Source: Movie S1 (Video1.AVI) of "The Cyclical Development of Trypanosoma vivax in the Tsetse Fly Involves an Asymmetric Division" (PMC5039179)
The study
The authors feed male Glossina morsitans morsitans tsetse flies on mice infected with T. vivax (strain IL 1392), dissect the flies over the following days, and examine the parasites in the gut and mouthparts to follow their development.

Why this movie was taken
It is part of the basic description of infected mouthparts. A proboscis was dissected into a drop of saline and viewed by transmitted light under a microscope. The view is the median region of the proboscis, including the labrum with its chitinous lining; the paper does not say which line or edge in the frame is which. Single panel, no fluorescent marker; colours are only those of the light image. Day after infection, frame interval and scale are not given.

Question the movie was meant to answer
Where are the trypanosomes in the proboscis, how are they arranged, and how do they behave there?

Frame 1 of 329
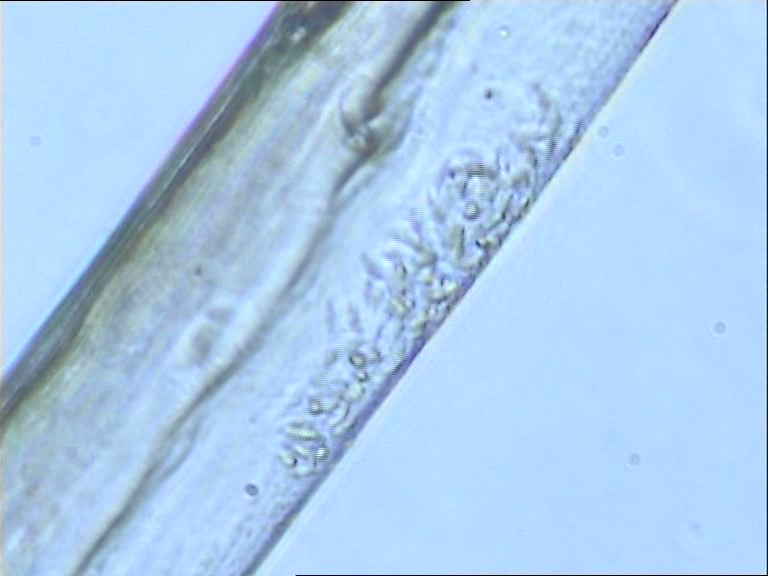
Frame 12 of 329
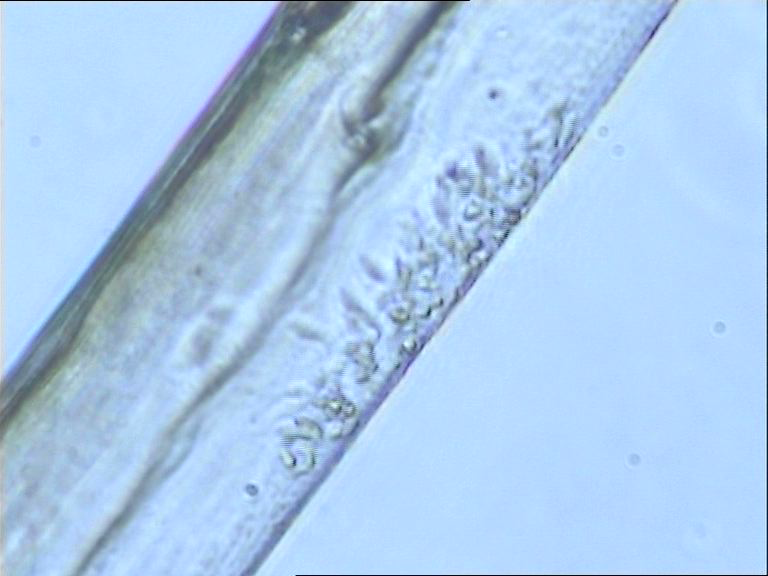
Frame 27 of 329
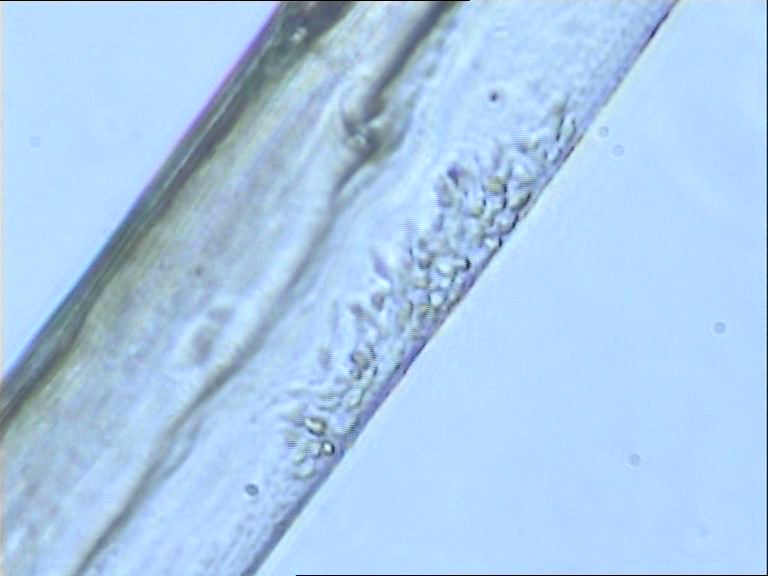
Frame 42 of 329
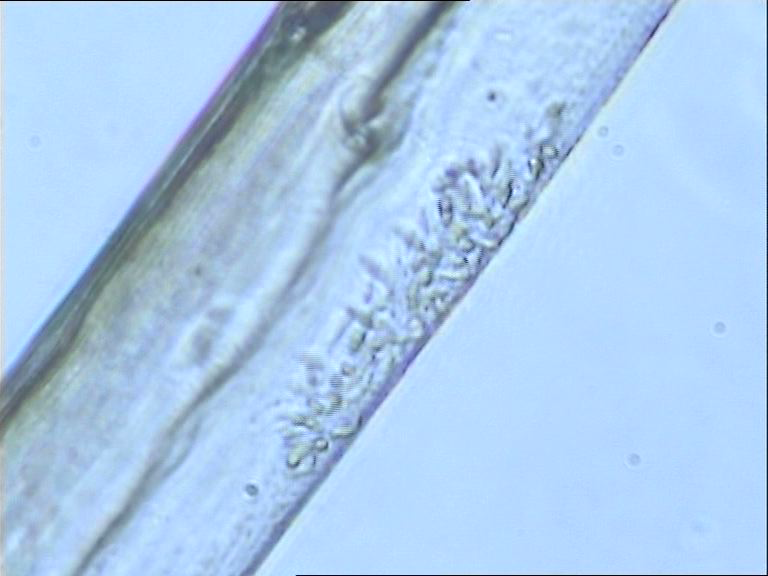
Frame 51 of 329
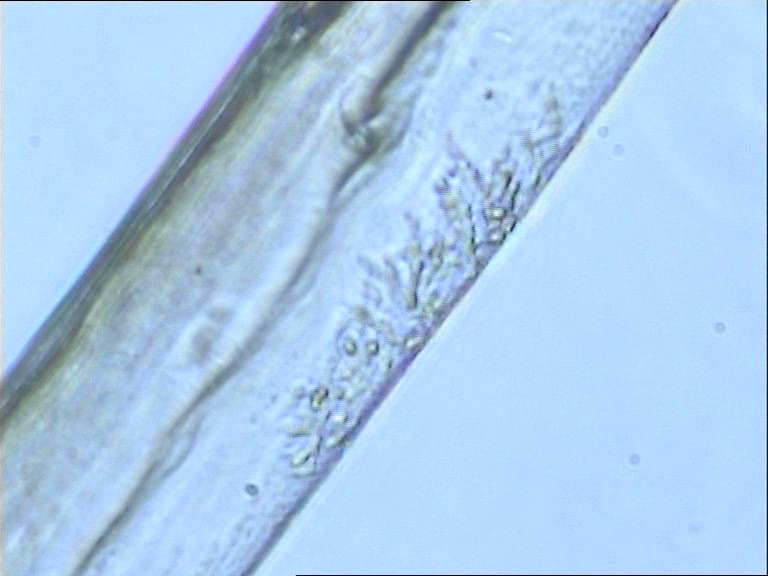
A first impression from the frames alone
A cell swings about a pivot well away from the wall, sometimes with a thin hooked end on its wall-facing side. The frames show a slender body repeatedly swinging out across the proboscis (near frames 10, 91-104, 142-150, 179-197, 207, 254 and 319-329) and folding back, with its base near one place. At 179-197 a fairly straight body ends in a thin part that curves back toward the colony. Attachment by the flagellum is established for this parasite. It is inference that a long, compliant flagellum acts as a hinge while the body stays stiff. The alternative is anchorage on lining above or below the focal plane. If the tether is long, colony depth would depend on tether length as well as body length.

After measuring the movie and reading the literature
One tethered trypanosome pivots near its thin base
In a dissected tsetse proboscis, one tracked parasite at the inner edge of the colony swings through up to about 150 degrees in one continuous sweep around a point at or just beyond its tapered end; a thin curved thread is sometimes visible there, but where it is fixed cannot be seen.

The tests that would decide the mechanism, a focal series and a flagellar label, cannot be run on this file. What follows concerns one cell site.

Trypanosoma vivax lives in the tsetse proboscis as epimastigotes stuck to the lining by the flagellum. The first reader noticed one cell, set in from the wall, swinging about a fixed base with a hooked thin end. The motion is real. After checking drift, duplicates and interlacing, I tracked the body in 185 of 329 frames, in six episodes. Its axis turns through 153 degrees in the longest episode and 172 over the movie. The least-moving point on its axis returns to within about 8.5 px in all six episodes. Before a sign correction, shuffling the orientations never matched it in five of six episodes; the sixth, which held the flipped frames, was marginal.

The pivot estimate lies beyond the segmented end in six of six episodes, but its interval excludes that end in only two of four that could be tested. Pooled before correction, the end was about as steady as the pivot (8.0 against 7.9 px). 'At or just beyond the tapered end' is therefore as far as the data go. Body stiffness is not shown either, because the segmentation favoured a set size.

The thin curved neck is clear in one episode, frames 183-205, and weak in another. At 91-101 and 184-192 a second object meets it and exaggerates the hook. The paper's fixed epimastigotes have just such a spindle body and curved free flagellum, so flagellum is a sound inference.

A long tether to the visible wall does not follow. The pivot is 74 px from that wall, 2.2 segmented lengths, while the mean flagellum is 10.5 um. With a visible body near 6 um, an assumed scale, the flagellum would be too short. Contact with lining at another depth fits better; a neighbouring cell remains possible. A different cell does show a thin process meeting the wall (frames 168-190).

Video2 shows one other cell with a kinked thin base, by eye, and is probably the same proboscis, so it is not independent. A swap of cells between episodes is not excluded.

The source paper states flagellar attachment and cites this movie without, in the passages read, describing the swing. The nearest opened paper reports T. congolense daughters tethered by a long free flagellum. What is left as new is one measured swing and pivot in T. vivax: a known kind of attachment, of modest interest.

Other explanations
1. Long tether to the visible wall. For: a different cell has a thin process meeting the wall. Against: here the hook is followed only 10-20 of 74 px, and would exceed the mean flagellum under the assumed scale. About 0.1.
2. Held by, or unfinished division from, another parasite. For: a second body meets the neck at 91-101 and 184-192. Against, by eye: it moves away in 193-203 while the swing continues about the same place. About 0.15.
3. Different cells in turn across the hidden gaps (27-81, 124-137, 152-162, 214-231, 273-299): not excluded; similar size is weak evidence because the segmentation favours it. About 0.2 for at least one swap.
4. Free cell pushed by neighbours or flow: rotation about its own centre is rejected by permutation in 5 of 6 episodes. Under 0.05.
5. Hinge at the body's own tapered end, no bare tether: not excluded; fits D, E and the pooled comparison of end with pivot.
6. Interlacing, drift or segmentation as the cause of the swing: excluded.
Rivals 1-3 and 5 overlap with the best reading, so these are not exclusive shares.

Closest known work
Nearest opened: PMC5957336 (passages), T. congolense daughter cell 'apparently tethered to the centre of the mother cell by its relatively long free flagellum', with movies, one from a proboscis; also restates attachment of T. congolense and T. vivax by the flagellum. Same: flagellum as tether. Left as new: only the measured swing and pivot of one T. vivax cell in the proboscis.
PMC5039179 (source, passages): same cells, flagellar attachment stated; pivot motion not described in what I read.
PMC3384477 (passages): live T. congolense with an elongated posterior of 'rigid appearance'; other species, no anchorage geometry.
PMC5606065 (passages): T. congolense clusters on the labrum wall; cites Vickerman 1973 on T. vivax attachment (not read); no motion analysis.
PMC10195081 (passages): Leishmania haptomonads, shortened axonemes and plaques, some movement of attached flagella in vitro; other parasite and host.
PMC11520290 (abstract opening only): Crithidia adhesion with live imaging.

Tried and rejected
Innermost blob per frame jumped between cells; a bar model sat off the body; a check failed on an empty seed. Replaced by seeded component tracking. Orientations flipped by 180 degrees in a few frames of 255-275, corrected; permutation not rerun afterwards. Bootstrap not possible for episodes A and C. The cell was not found in Video2. No calibration in um.

